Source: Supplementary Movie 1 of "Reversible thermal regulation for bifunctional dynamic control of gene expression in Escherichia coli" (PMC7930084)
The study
The authors build a two-plasmid genetic switch in E. coli (strain JM109SGL) that takes temperature as its only input, and test how it controls pairs of genes in cells, colonies and fermentations.

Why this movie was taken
It follows the original version of the switch (constructs 155+165) in single living cells after a temperature change. Cells were grown overnight at 37 °C, then placed under a thin layer of LB agarose (about 1.5 mm) and imaged at 30 °C for 12 h on a confocal microscope (100× oil lens). mRFP (red) is made together with the repressor PhlF from a promoter controlled by the temperature-sensitive repressor CI857. sfGFP (green) is made from a promoter that PhlF represses. The fluorescence is overlaid on a grey image of the cells, in a single panel. Images were taken every 10 min; the elapsed time in hours is printed at top left and the temperature regime at bottom left. Scale bar 2 µm.

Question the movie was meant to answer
Do red and green fluorescence change in the cells after the move from 37 to 30 °C, and if so, when and in which cells?

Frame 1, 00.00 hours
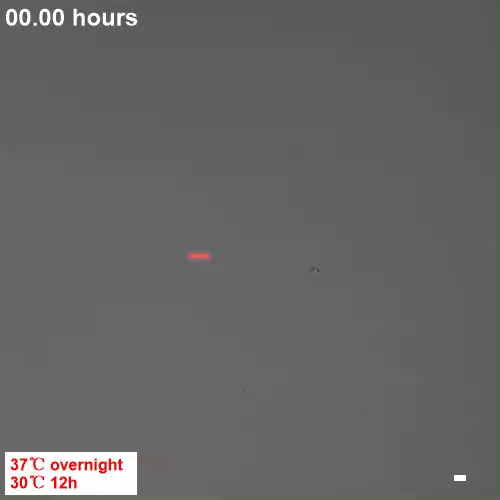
The system is a single *E. coli* cell carrying a two-layer repressor cascade that turns temperature into a choice between two genes. When warm, CI857 is destabilised and holds its operators poorly, so the cell makes PhlF and mRFP together, and PhlF keeps the sfGFP promoter shut. At 30 °C, CI857 should fold and bind well, stopping new PhlF and mRFP synthesis and eventually releasing sfGFP. The experiment asks whether living cells make that switch, how quickly, and whether all members of a lineage do so together.

The cell now still carries its 37 °C state: a short rod, roughly 3–4 µm long, is filled with mRFP and shows no evident sfGFP, as expected if PhlF was abundant overnight. This mRFP reports past expression, since the protein persists after its promoter closes; the frame cannot tell whether CI857 has already re-engaged. Because mRFP is generally stable, its loss will probably depend largely on dilution by growth, and PhlF may also have to be diluted before sfGFP can appear, so a lag is likely. The cell comes from an overnight culture and is probably near stationary phase, so it may first need to resume growth on the fresh LB.

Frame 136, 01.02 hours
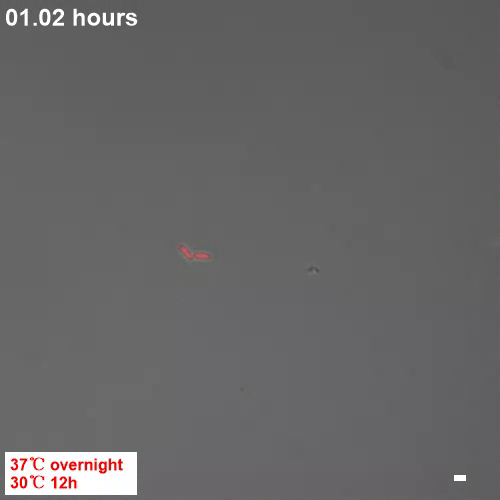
The cell has left its lag, resumed growth and divided, which is the step that should start diluting its 37 °C proteins. It lengthens little for the first 20 minutes, then mRFP dips at mid-cell by about 0.5 h, and two separate cytoplasms are evident by roughly 0.7–0.9 h. Division came after only modest elongation, so the cell had probably entered lag with replicated chromosomes. The daughters, each about 3 µm long, now form a V joined at their new poles, probably because elongation under the agarose makes the pair buckle.

Both daughters inherit similar mRFP, as expected for a soluble protein, and probably PhlF with it. Their mRFP looks weaker than the mother's; growth of less than twofold could explain part of this, but focus or bleaching may contribute, so it does not prove that CI857 has closed the promoter. Neither shows sfGFP, consistent with inherited PhlF still repressing it.

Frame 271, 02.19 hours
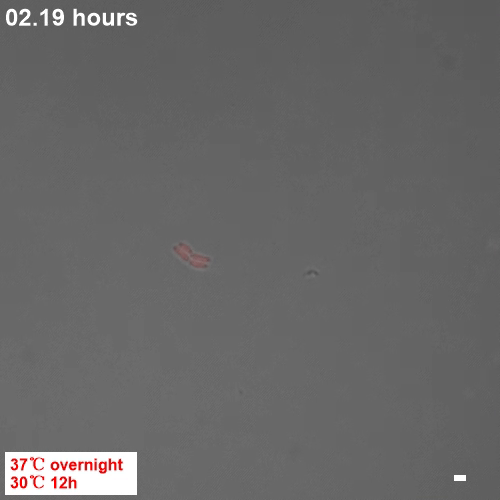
Both daughters have now completed a second, nearly synchronous cycle, so growth is diluting the 37 °C state faster than it did during lag. The V-shaped pair slides until the sisters lie side by side by about 1.5 h, a common rearrangement in confined *E. coli* microcolonies, probably driven by elongation against the agarose and lateral contact. The parallel rods lengthen, then both show a mid-cell gap by about 1.9 h, giving a compact four-cell array. Roughly an hour has passed since the first division, and this time the cells grew substantially before dividing.

mRFP is clearly weaker in all four cells, and similarly so, mainly because the same protein is spread through more cell volume: summed over the lineage, the signal falls by only about a fifth while total cell length slightly more than doubles. Continued synthesis at the old rate would have raised that sum, so CI857 has probably largely stopped it; bleaching or focus may explain the small loss. No sfGFP is evident: PhlF has probably been diluted too, but enough may remain to repress its promoter, and sfGFP would also need time to accumulate and mature.

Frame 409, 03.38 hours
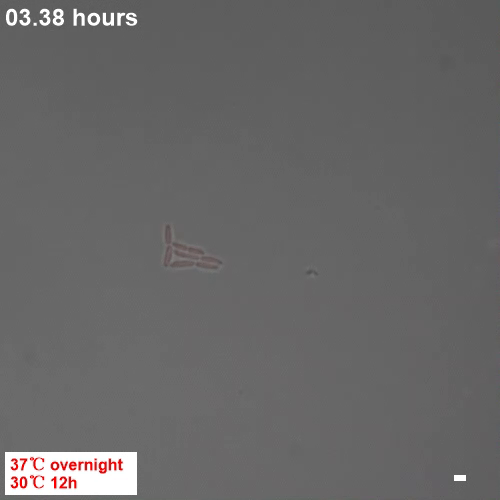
The lineage has gone through a third round of growth and division, from four cells to eight, so its 37 °C proteins are being diluted further. The four sisters first lengthen. One is already swinging out of the array by 2.5 h, probably pushed by its neighbours' elongation, and its daughters now lie end to end at a steep angle to the other rows. Synchrony is loosening slightly: one rod of the lower row shows a mid-cell gap by about 2.9 h and the swung-out rod by 3.0 h, while the others follow by 3.2–3.4 h, and the newborn cells differ in length.

mRFP fades in every branch, leaving only a faint, similar signal. Yet its sum over the lineage stays almost level while the area covered by cells rises about 2.5-fold, so growth is diluting a fixed stock: bleaching contributes little, and CI857 has probably blocked most new synthesis. If PhlF is equally stable, about three biomass doublings would leave roughly one-eighth of its starting concentration. Still, no cell shows evident sfGFP: that remainder may still repress its promoter, or new sfGFP may be too scarce or immature to detect.

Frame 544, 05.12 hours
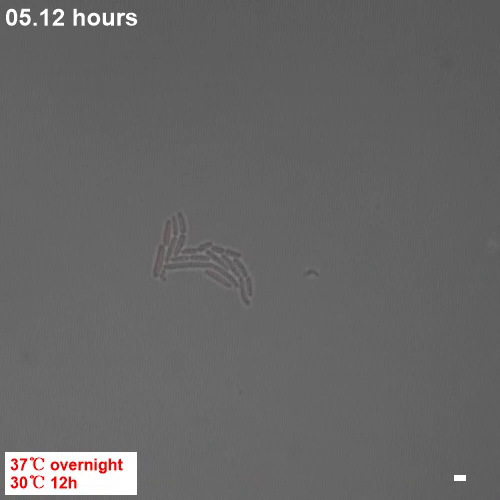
The lineage has grown from eight cells to roughly twenty, and its members no longer lose their 37 °C state in step. mRFP begins to differ between neighbours by about 4.2 h. By now most cells have almost none, while two on the outer edge of the upright branch and one along the lower edge of the other arm remain visibly brighter. Bleaching cannot explain this, because adjacent cells receive similar light.

Stalled growth probably does. All three bright cells date from the divisions at about 2.9–3.2 h and have not divided since, whereas most other branches have. The lower one doubles to about 5 µm by 4.2 h and then stops lengthening while nearby rods divide and push the arm into a curve. The outer two are sisters, and the lower cell's sister has become a long rod that keeps growing and looks dim, so delayed division occurs in two families but only the stalled cells keep mRFP. Residual expression could also persist, perhaps from differences in plasmid copy number or CI857 level; the frames cannot exclude it.

No sfGFP is evident, even in the dimmest cells, so loss of mRFP precedes any detectable sfGFP. Enough PhlF may remain to repress its promoter, or sfGFP may still be too scarce to detect.

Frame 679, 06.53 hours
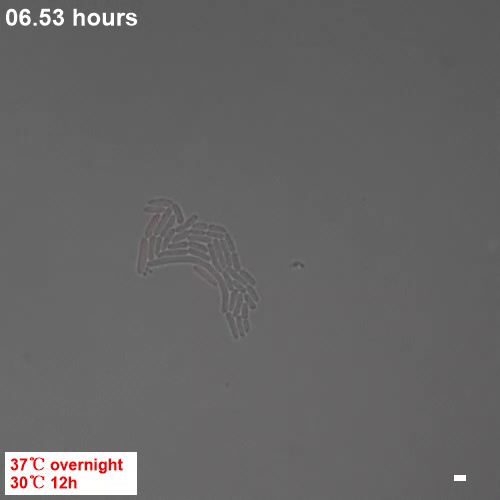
Growth now separates the lineage into two behaviours: most cells keep dividing and have lost nearly all visible mRFP, while the three mRFP-retaining cells have almost stopped growing. Cell number roughly doubles to just over 40, yet the two cells on the outer edge and the one along the concave lower edge stay undivided and gain at most about half a micrometre. Their mRFP stays essentially constant meanwhile. This strengthens slow growth as the main reason they keep it: with little new volume they barely dilute their old protein, and light exposure does not visibly bleach it. Why they slowed is unclear, and a little residual synthesis could still help to hold the level.

A long rod beside the lower bright cell elongates yet looks dim, as expected if growth, rather than division itself, dilutes mRFP. The expanding rows fold the upper tip over by 5.8 h, then crowd and buckle the lower arm after 5.9 h.

No sfGFP is evident after about five doublings of cell number. PhlF may repress even at low levels, or leaky synthesis below mRFP detection may replenish it.

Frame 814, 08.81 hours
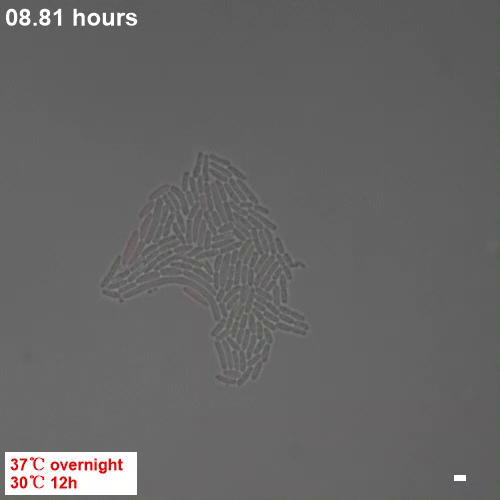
The second half of the switch begins to show: fast-growing cells in the packed core and lower arm acquire faint sfGFP between about 8.4 and 8.8 h, hours after they lost visible mRFP. The lineage has grown to well over 100 cells, about seven doublings from the founder. If PhlF is stable and no longer made, growth would leave it near 1/100 of its starting concentration, probably low enough for the sfGFP promoter to open. The weak signal fits early accumulation, although maturation and detection limits mean the promoter probably opened earlier.

Onset is uneven: the upper lobe and many rim cells show little or none. Small differences in inherited or leaky PhlF, or in plasmid copy number, could explain this; crowding or signal summed through a thicker core could also contribute.

The three mRFP-retaining cells remain undivided and show no sfGFP, as expected if slow growth preserves PhlF along with mRFP. A few other cells in the upper lobe carry only traces of mRFP.

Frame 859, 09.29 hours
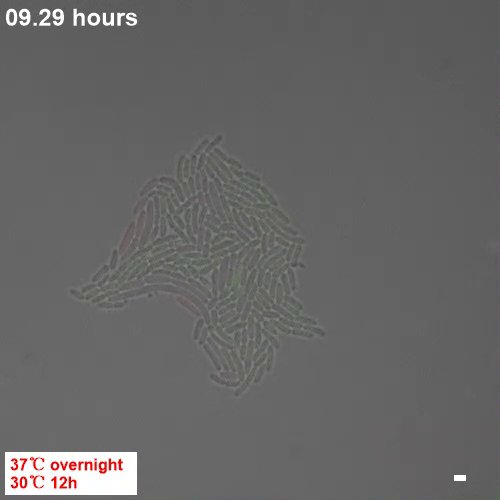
The switch to sfGFP is spreading through the lineage: what was a faint signal in the core and lower arm now also reaches the outer flank of the upper lobe, from about 9.0 h, and the rows of the left arm by 9.3 h. Cells in separate branches are therefore probably reaching a PhlF level too low to keep the promoter shut at similar times, after similar amounts of growth. Signal in the flat flank and arm weakens the idea that core thickness or crowding explains the onset.

sfGFP remains weak and patchy, strongest in a small part of the core. Uneven leftover PhlF or plasmid copy number could cause this, but image compression blurs single-cell differences.

Growth continues, pushing the left arm's tip outward by about 5 µm. The three mRFP-retaining cells stay undivided without evident sfGFP, so most of the lineage now contrasts with these slow growers, which still hold the 37 °C state.

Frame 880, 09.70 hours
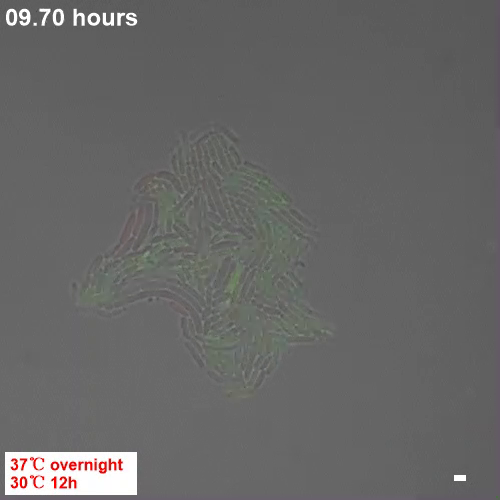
More of the lineage is now making sfGFP, and cells that had already switched are accumulating it. The colony's average signal roughly doubles by 9.46 h and again by 9.70 h, while its footprint grows only about 10% per step, so synthesis far outpaces dilution. By 9.46 h the bright patch in the core resolves into one or two rods directly beside a rod with almost none. Such close neighbours share temperature and nutrients, so cell-intrinsic differences, probably in leftover PhlF, plasmid copy number or expression noise, explain this better than local conditions. By 9.70 h, sfGFP reaches most branches, including the left arm, the outer flank, the lower lobe and the shoulder near the mRFP-retaining cells, though image smearing blurs which individual cells carry it.

This fits progressive release from PhlF. Switching is incomplete: the upper tip and long curved rods along the concave edge show little sfGFP despite low mRFP, so losing visible mRFP does not by itself mark an open sfGFP promoter.

The three slow growers keep their mRFP and still show no evident sfGFP.

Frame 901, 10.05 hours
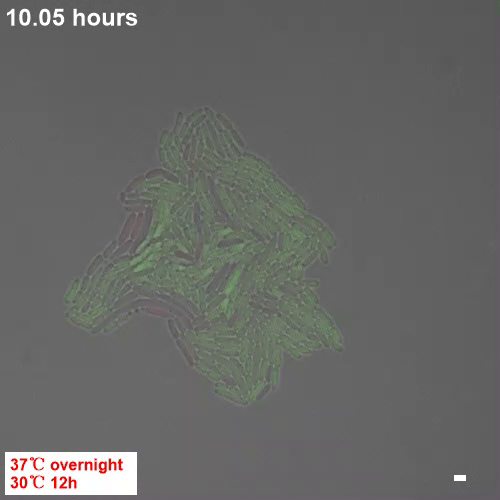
Most of the lineage has now switched to sfGFP: the signal is stronger and more even, and it includes much of the upper lobe, which had lagged. The average level rises by about three-quarters in a third of an hour while the footprint grows less than a fifth. This fits a PhlF level diluted below what its promoter needs in nearly all growing branches, with sfGFP made much faster than the still-expanding colony dilutes it. The brightest cells are short files of rods in the core and beside the outer mRFP-retaining cells, perhaps relatives that opened early.

The exceptions are now clear. The slow growers keep mRFP without evident sfGFP, and a few core and upper-lobe rods with traces of mRFP are also dark, as expected if mRFP marks remaining PhlF. Other rods, including long ones on the concave edge, show little of either, perhaps because residual PhlF still represses, or because of plasmid loss or poor physiology.

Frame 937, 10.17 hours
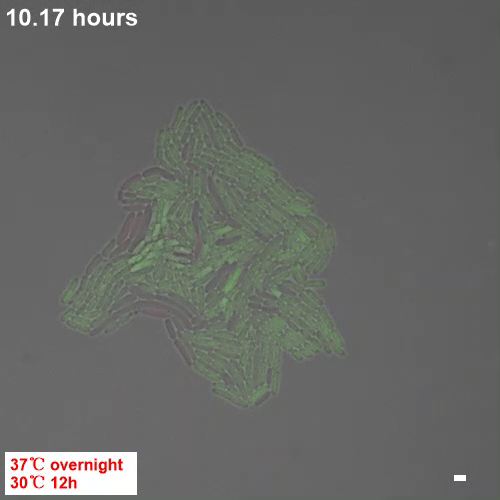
The lineage largely holds the state it had reached: sfGFP persists in nearly all growing branches while growth continues, so synthesis is at least keeping pace with dilution. Only one imaging step separates these frames, and the average sfGFP signal barely changes. The growing rods push the upper tip outward by about 1 µm and rearrange the cells on the outer flank into a rounder front.

Individual differences are now easier to see. Short, bright rods stand out beside the outer mRFP-retaining cells, and a single bright rod lies among dimmer ones near the base of the lower lobe. A ten-minute burst of synthesis is unlikely to explain that rod; the sharper image probably reveals earlier variation in when PhlF was lost or in plasmid copy number.

The slow growers keep mRFP without evident sfGFP, and a curved rod at the shoulder above the outer pair also carries faint mRFP. Dark rods persist in the core and along the concave edge, so their difference from neighbours is not just a brief delay.

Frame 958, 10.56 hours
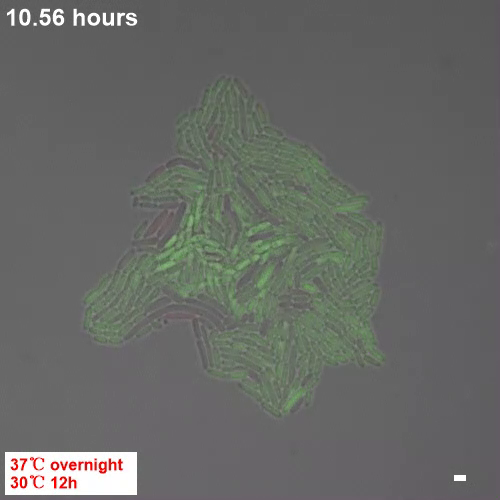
Cells that have released the sfGFP promoter are still accumulating its product, now most strongly through the core. The bright files beside the outer mRFP-retaining cells have become a broader patch of mainly short rods, while most longer rods toward the rim stay moderately bright. In 0.4 h the colony pushes its upper tip and outer flank out by about 4 µm, and growing rods fill the notch between the flank and the neighbouring arm.

This pattern revives a role for position that I had played down: crowding may not set onset, but it could raise sfGFP level. Crowded interior cells probably grow more slowly, so they dilute new sfGFP less; shared ancestry or overlapping cells could also contribute. Slow growth would thus act in opposite ways, preserving PhlF before release but concentrating sfGFP afterwards.

The slow growers still hold mRFP without evident sfGFP, and growing neighbours now extend past the outer pair. Several core and concave-edge rods remain dark.

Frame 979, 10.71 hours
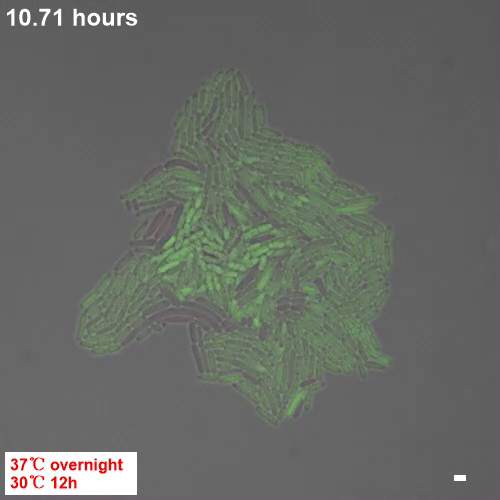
The colony's growth is now concentrated toward its edge, while the sfGFP-rich core spreads slowly. In this single imaging step, the upper tip, left arm, right flank and lower lobe each advance by a little over 1 µm and the whole footprint grows about 9%, yet core landmarks spread by only about 3% in area. Core cells may therefore grow slowly, or their growth may push cells up into a second layer, which *E. coli* microcolonies under agarose form first near their centre (PMC4208374).

Core sfGFP nevertheless rises by about a quarter, against less than a tenth at the rim, and more short, plump rods stand out there. Continued synthesis with little dilution would do this, but so would switched cells stacking above one another. Rim cells keep a moderate level, so their synthesis roughly matches growth. Position is not the whole explanation: an isolated rod at the tip of the lower lobe is also very bright, probably reflecting plasmid copy number or earlier release from PhlF.

The slow growers retain mRFP without evident sfGFP, and the dark rods have not switched. Low mRFP therefore does not guarantee sfGFP.

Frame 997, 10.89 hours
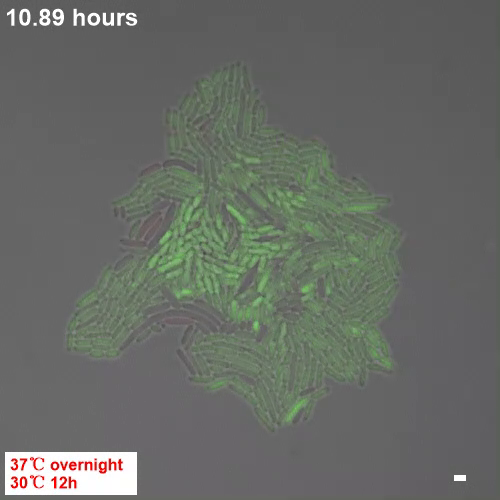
The colony has kept its switched state while growing for one more imaging step, and rim cells hold a moderate, nearly constant sfGFP level, so synthesis still about matches dilution there. The core behaves differently: its sfGFP rises by nearly a fifth, and the area of very bright, short rods roughly doubles. With the rim steady in the same image, a general brightness change cannot explain this; continued synthesis, stacking of cells or a local change of focus could.

Growth pressure is doing most of the visible work. The upper tip, left arm and right flank advance roughly 1–2 µm, and the outer mRFP-retaining pair is carried outward by about 1.5 µm together with the adjoining core rods. The core's open side therefore still spreads. On the concave edge, a file of dark rods kinks at its joint, probably pushed by the growing lower lobe.

The slow growers keep mRFP without evident sfGFP, so they move passively while their circuit state stays put. Dark rods still touch very bright ones, including near the dark cluster, which again favours cell-intrinsic differences over local conditions alone.

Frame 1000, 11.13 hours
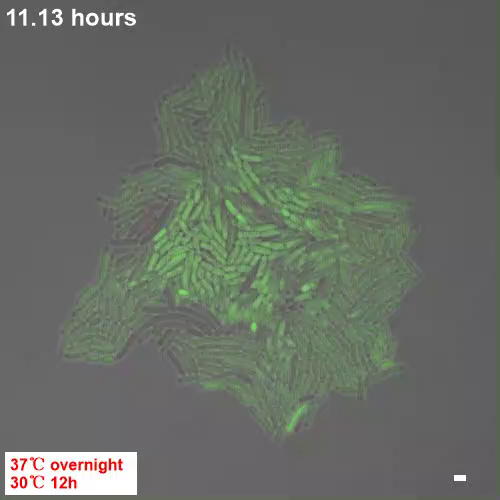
The colony keeps its switched state while growth is again strongest near its edge. Over about a quarter of an hour, the upper tip, right flank and outer flank advance roughly 2–3 µm, and the left arm about 1 µm. Isolated bright rods deep in the core barely move; core landmarks spread at about half the rate of the whole footprint, so the interior expands, but slowly.

Core sfGFP rises by about another quarter while the rim level hardly changes. Both regions probably make it, with faster growth diluting it more at the edge, although stacked cells may add to the core's signal. A file of bright rods now stands out between the core and upper lobe. It replaces a blurred patch, so these cells probably came into focus or slid between layers rather than switching abruptly.

Growing rods begin to enclose the outer mRFP-retaining pair, which still holds mRFP without clear sfGFP. The third slow grower, on the concave edge, cannot be judged in this smeared image. The dark concave-edge rods around it remain unswitched.

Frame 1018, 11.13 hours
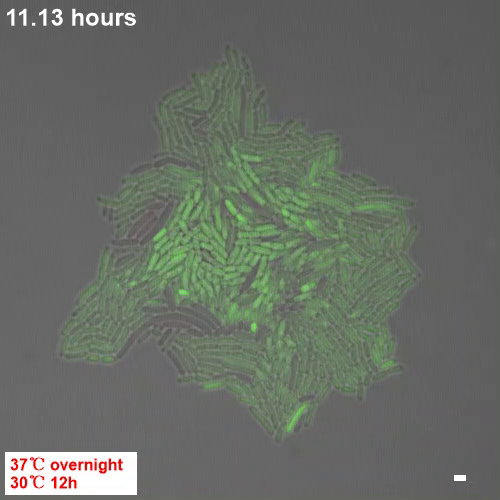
The colony has not changed: the clock still reads 11.13 h and every rod keeps its place, so this is the same moment seen more sharply, and the clearer cells reflect image quality rather than new synthesis.

The sharper view does refine the circuit's state. The outer slow-growing pair still holds faint mRFP, and so does the third slow grower, now tucked inside the nest of curved dark rods on the concave edge. Neither site shows clear sfGFP, consistent with PhlF persisting there.

Rim cells now resolve as individual rods with fairly similar, moderate sfGFP, so most growing cells at the edge have switched, at a lower level than the short core rods. Exceptions remain cell by cell: at the lower lobe's tip, a dark rod lies next to a very bright one. Neighbours this close share conditions, so plasmid copy number, leftover PhlF or poor physiology probably separates them.

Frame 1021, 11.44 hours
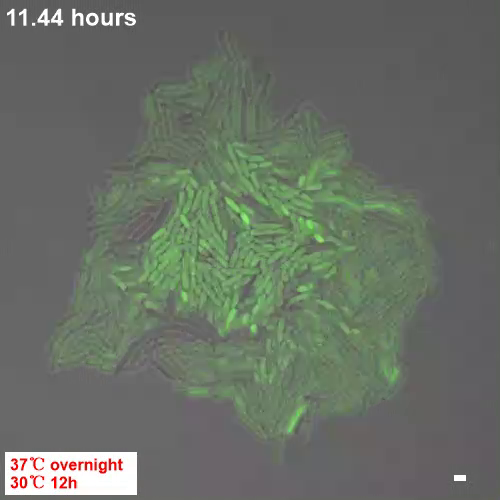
The colony keeps its switched state, and growth over these 0.3 h (about two imaging steps) again goes mainly into its edge. The upper tip, right flank and lower lobe advance roughly 3 µm and the left arm a little over 1 µm, while growing rods fill the notch between that arm and the flank holding the outer mRFP-retaining pair. The pair itself hardly moves and is now more enclosed.

Core landmarks, such as the bright end-to-end rods near its top, also stay almost in place, supporting slow lateral expansion there. sfGFP still climbs, by just over a tenth in the core and about a fifth at the rim, so synthesis exceeds dilution in both. More short, bright rods are distinct on the core's right side and at the left arm's base, and the very bright area nearly doubles. They probably came into focus, perhaps as crowded cells formed a second layer, since so little time makes fresh switching unlikely.

The outer pair keeps faint mRFP without evident sfGFP, and dark rods persist in the core and along the concave edge. Image smearing prevents judging individual rim cells.

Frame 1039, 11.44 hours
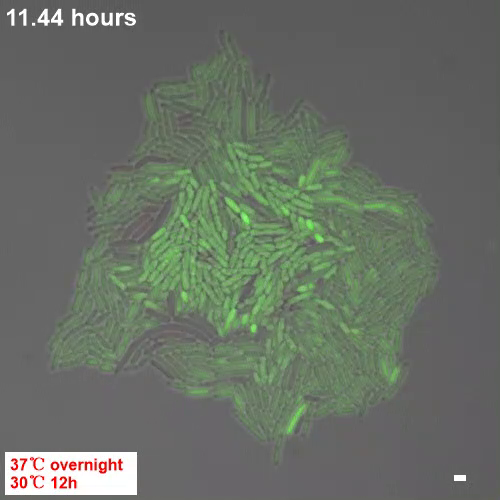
The colony has not changed: the clock still reads 11.44 h and every rod keeps its place, so the finer detail is the same moment seen more sharply, not new synthesis.

The right flank and lower lobe, smeared before, now resolve into aligned, mostly slender rods with fairly even, moderate sfGFP. Most growing rim cells have therefore switched, and they share a similar balance between synthesis and dilution. Core rods are shorter, plumper and brighter. Slow growth could shorten them and concentrate sfGFP, but *E. coli* in poorer media is narrower as well as smaller (PMC13426487), so their plumpness points at least partly to a second layer or a different focal plane.

Traces of mRFP are visible in the third slow grower, inside the curved bundle on the concave edge, and in a few upper-lobe rods, as well as in the outer pair, and none of these shows clear sfGFP. The 37 °C state thus persists at several separate sites, probably with some PhlF still present.

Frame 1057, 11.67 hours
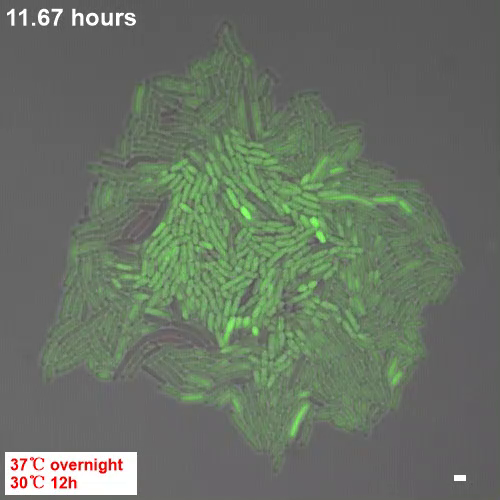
The colony keeps its switched state while growing rods again push its edge outward, most strongly at the right flank, which advances about 4 µm in about 0.23 h. The outer flank and left arm gain roughly 2 µm, and the upper tip and lower lobe about 1.5 µm. Core landmarks shift by only about 1 µm.

Switched cells still divide: on the right, the outer of two long, sfGFP-rich rods now kinks at a probable new septum. Both halves stay similarly bright, as expected when daughters share a soluble protein. These long rods show that high sfGFP does not require the short, crowded core form.

Short, bright rods occupy about half as much area again, extending toward the right flank. The spread is too fast for fresh switching, so crowding into a second layer or a focus shift probably explains much of it. sfGFP within the core also rises by about a sixth, whereas the rim barely changes, so the core is still accumulating it.

The outer pair, the third slow grower on the concave edge and a few upper-lobe cells keep mRFP traces without evident sfGFP, so these exceptions persist near the end of the 12 h.

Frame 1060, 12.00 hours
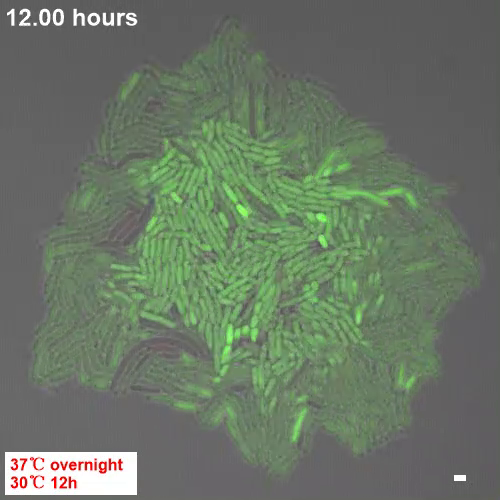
The colony ends the 12 h in its switched state and still growing. Over the last 0.33 h, the flank outside the outer mRFP-retaining pair spreads by up to about 5 µm and the right flank by about 3 µm, while the upper and lower tips gain little. sfGFP stays level at the rim, where synthesis now roughly balances dilution, but still rises by about a tenth in the core. The short, very bright rods now cover about a third of the footprint.

Core cells also still grow and divide: a bright rod at its lower edge becomes two or three shorter bright cells in line, and two bright end-to-end cells on its right move apart as one tilts. Expansion there is slow, not stopped.

The outer pair and the third slow grower on the concave edge keep faint mRFP without evident sfGFP. The lineage therefore answers yes, but with a long delay: most cells lost visible mRFP by about 5–6.5 h, yet gained detectable sfGFP only between 8.4 and 8.8 h or later. That fits PhlF dilution by growth limiting the switch, though PhlF itself was never measured.

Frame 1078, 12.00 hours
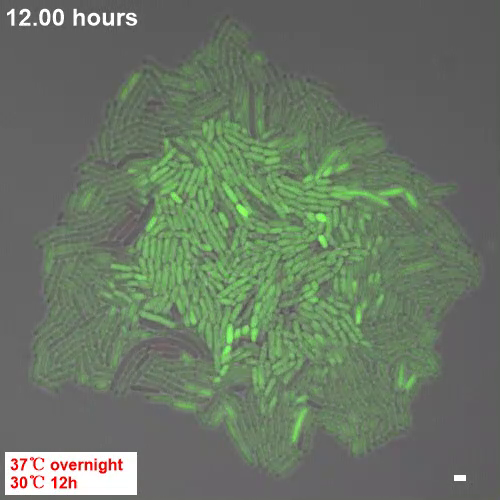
The colony has not changed: the clock still reads 12.00 h and the rods keep their places, so this is the same endpoint seen more sharply, not further growth or sfGFP synthesis.

The left arm and right flank, smeared before, now resolve into aligned, slender rods with fairly even, moderate sfGFP. This strengthens the conclusion that most growing rim cells have switched, and at a lower level than the short core rods.

The exceptions also stand out more clearly. Faint mRFP remains in the outer pair and in the third slow grower on the concave edge, and both sites lie among dark rods that show little of either reporter. On the concave edge these rods form a nested, curved bundle around the slow grower. The bundle appears to trace back to the long rod that was that cell's sister, so its members may share an inherited defect, such as plasmid loss or poor physiology. Residual PhlF below mRFP detection could also keep them dark; the two reporters alone cannot tell these apart.

